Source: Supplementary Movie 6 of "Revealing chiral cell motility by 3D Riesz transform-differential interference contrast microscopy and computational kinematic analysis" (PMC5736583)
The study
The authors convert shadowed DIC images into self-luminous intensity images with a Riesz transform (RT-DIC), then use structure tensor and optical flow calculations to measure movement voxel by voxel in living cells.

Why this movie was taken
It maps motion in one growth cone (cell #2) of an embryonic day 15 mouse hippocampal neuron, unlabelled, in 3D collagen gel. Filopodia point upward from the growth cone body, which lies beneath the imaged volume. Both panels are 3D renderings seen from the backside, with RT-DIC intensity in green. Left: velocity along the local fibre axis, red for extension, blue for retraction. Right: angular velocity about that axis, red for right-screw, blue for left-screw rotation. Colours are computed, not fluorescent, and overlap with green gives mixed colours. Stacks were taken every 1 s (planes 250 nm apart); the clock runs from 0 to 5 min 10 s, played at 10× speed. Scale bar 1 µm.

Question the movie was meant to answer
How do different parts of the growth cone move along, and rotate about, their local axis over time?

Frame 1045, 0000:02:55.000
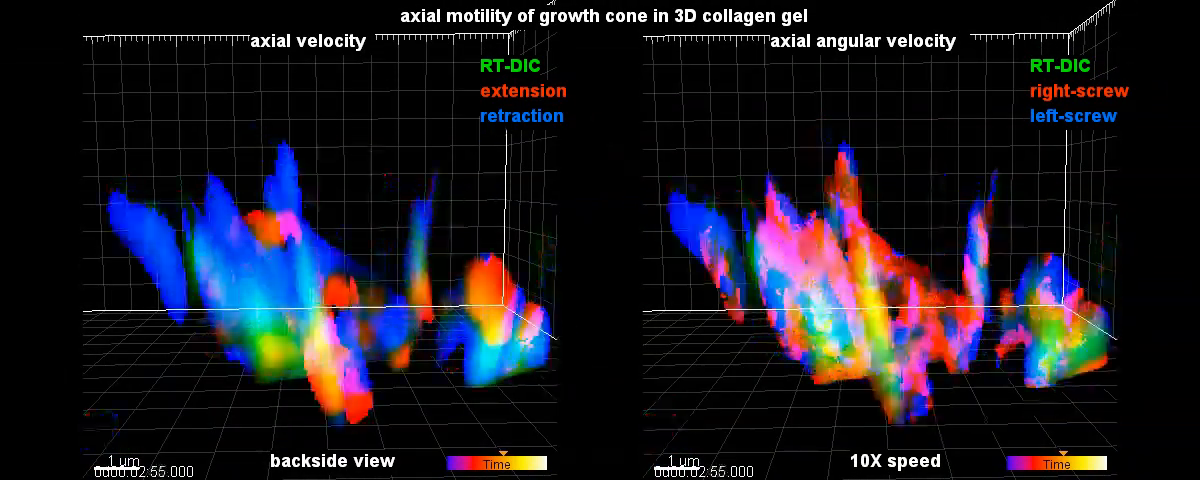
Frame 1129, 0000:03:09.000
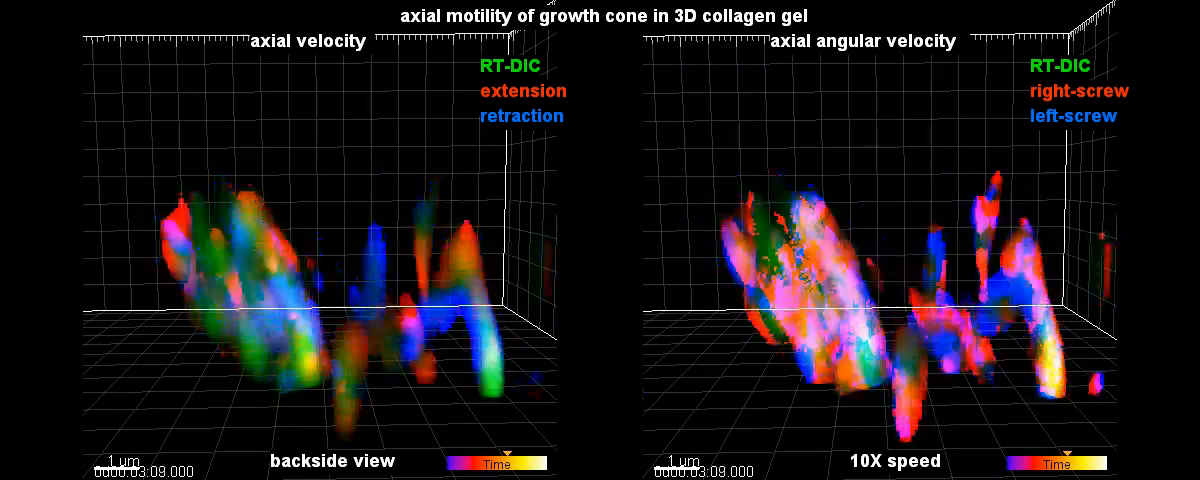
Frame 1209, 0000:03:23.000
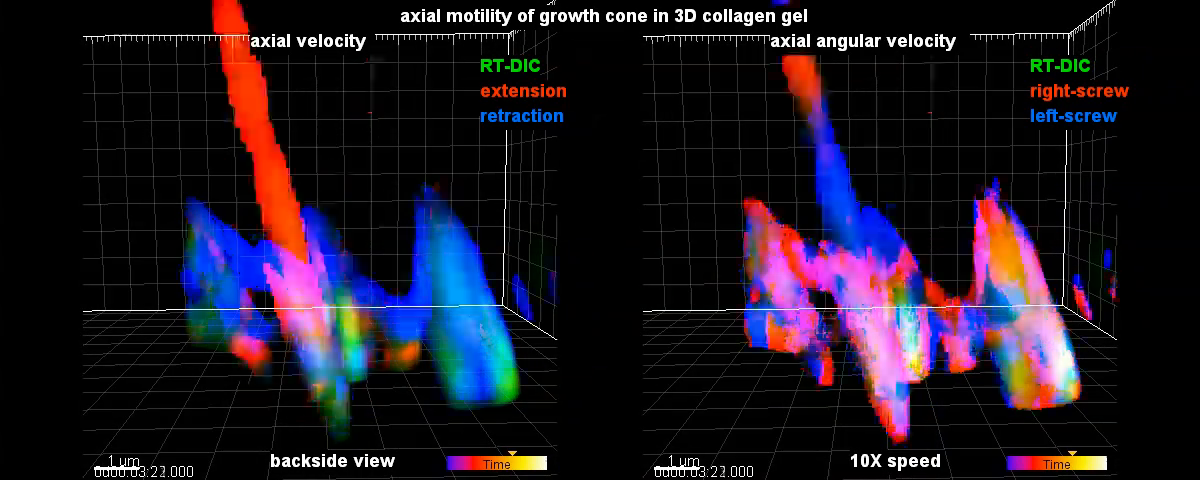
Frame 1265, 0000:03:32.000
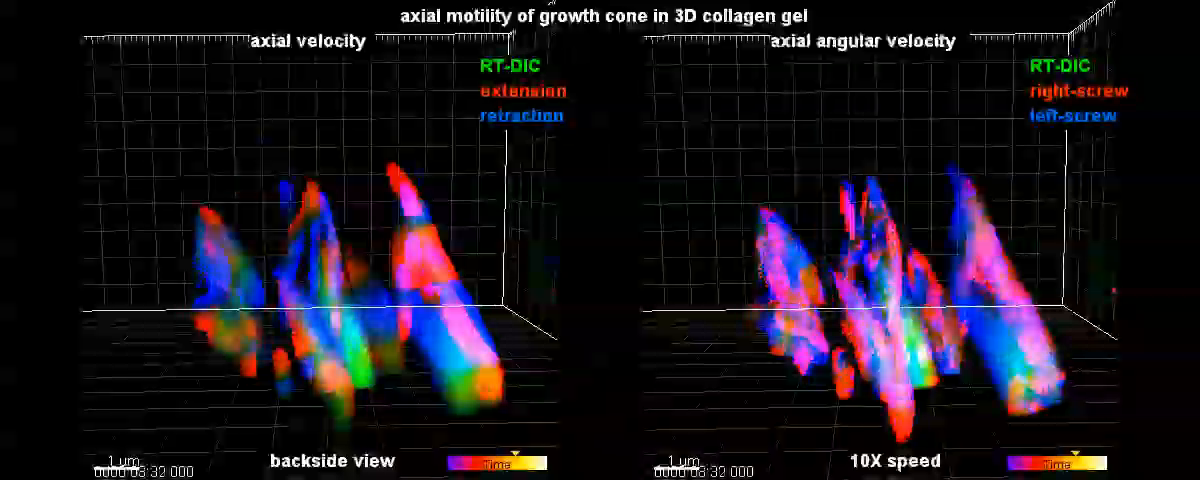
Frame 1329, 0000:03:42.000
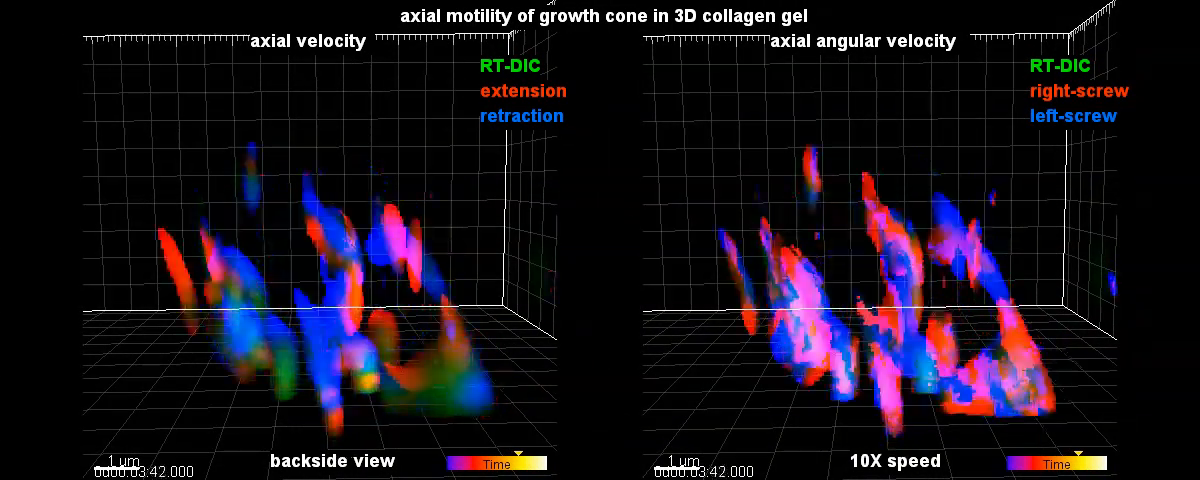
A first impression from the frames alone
A process several micrometres longer than its neighbours appears and is lost within about ten seconds. Frames: at about 201-203 s a long shaft leans away from the far side, is mapped as extending throughout and passes the top of the volume, at least 4-5 µm beyond its neighbours. Retraction then spreads up it, and it is lost from the tip downward along nearly the same line, leaving short central filopodia by 212 s. Knowledge: actin assembly and ordinary rearward flow in filopodia are far slower than this. Inference: entry and exit differ. Entry involves a change of lean, which suggests swinging. Exit along a constant line suggests sliding, or contrast lost progressively from the tip. A stored bundle or membrane tube sliding through the cone would be unusual. The strong velocity signal over weak RT-DIC intensity also allows optical flow falsely assigned to a faint object.

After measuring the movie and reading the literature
A long nerve-cell filopodium swings into clear view
In one growth cone, a thin process that seems to shoot out and vanish in ten seconds is most likely a filopodium that was already partly visible and swung sideways toward the viewer, although some real lengthening and shortening is not excluded.

Growth cones carry filopodia, thin actin-filled fingers that probe the surrounding gel. Here one finger seems to shoot several micrometres past its neighbours, leave the imaged box and vanish about ten seconds later. Everything below concerns one filopodium in one cell. The decisive tests, raw stacks and a membrane or actin label, could not be run.

The object is real. The same recording without velocity colours shows it in two views. The top view also shows a dim ridge at the same base for about twenty seconds beforehand, tilted 22 degrees to the left. Between 202 and 204 s it passes through a curved shape and straightens about 15 degrees to the right; its visible tip moves about 2 um in one second. The shaft stays in the top view until about 222 s, long after it is lost from the backside view, then swings left and nearly disappears before a ridge sweeps slowly back. The first reader's suspicion of a swing at entry is supported.

Perspective enlarges the event. Combining the two views puts the tip inside the volume at 8 of 8 time points, 6.0 to 7.5 um high in a 10 um volume, but near the backside camera, where objects are drawn about 1.4 times larger than at the centre.

Direction-dependent contrast may also contribute. The DIC shear axis runs from upper left to lower right, and the authors state that sensitivity is lower along it. Across seven periods the ridge is generally dimmer nearer that axis, but this is not clean: it is as dim at 0 degrees as at 22 left, and it lost over half its brightness between 184 and 202 s at constant angle. I therefore treat it as a possible contributor.

A pure swing is not proved. The visible projected length was only about 70 to 85 pixels before, against about 118 at 208 s, and the shaft is not evident in the backside view before the event. Visible length then falls from about 5.9 to 4.6 um in four seconds, using an assumed base height. Some real extension or retraction, or fading of the tip, remains possible. That it is the same filopodium throughout is inferred; two ridges cross here earlier.

Sweeping filopodia are known, including in collagen, and the source reports twirling and retraction. What is left is the timing: two fast flips and one slow return. That is too few to name a mechanism. A sliding stored bundle is not supported.

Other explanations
1. Sliding out of a stored bundle or membrane tube. For: extension then retraction colours; visible projected length grows across the event. Against: ridge at the same base for about 20 s before, a change of about 36 deg through a curved shape, and the shaft persisting until about 222 s. 0.05. 
2. Optical flow on no object. Against: RT-DIC alone shows the shaft in two views. 0.02. Velocity at entry may still be wrong: 2.1 um in 1 s is about 20 times the paper's mean voxel speed, and is mostly sideways (inference). 
3. A different filopodium replaces the faint one. For: two ridges cross here at 130-155 s, the shaft is not evident in the backside view before, and the visible lengths differ. Against: shared base, a curved intermediate, and no two ridges at once at the switch. 0.1. 
4. A collagen fibre plucked by the cell. Against: the shaft shortens at about 288-306 s, while nearby streaks in the kymographs stay in place. 0.03. 
5. Drift or splicing. Against: surrounding fibres do not jump; repeated frames are display holds. 0.01.

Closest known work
PMC8960877 (passages opened): filopodia sweep about their base, buckle and rotate in 3D, also in collagen I, with mean tip angular velocity about 0.4 deg/s free and 0.1 deg/s in collagen (other cell types). It cites 1.2 rad/s for macrophage filopodia and about 0.016 Hz for growth cone filopodia (Tamada 2010; not found, not opened). Same: sweeping about a base. Differs: an abrupt change of about 36 deg in about 2 s after about 20 s at rest, comparing one event with averages. PMC5736583 (source, opened): same recording, average kinematics, no account of this event. PMC3012734: opening of abstract seen only, not opened. What is left as new: only the rest-and-flip timing in one filopodium.

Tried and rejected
Direct height reading from the backside view (perspective confounds it; triangulated instead). The base-height search gave z = 1.0-1.25 um, at or near the edge of the search, with a mismatch of 7-9 px in 2 of 3 cases; I used an assumed 3.5 um, so absolute lengths are uncertain. If the base is lower, lengths are greater. Backside tracking after 213 s jumped to other filopodia and was not used. Movie 7 was uninformative; its clock runs about 9 s behind at the same frame numbers. My first idea that shear-axis contrast alone explains the appearance was weakened by dimming at constant angle.

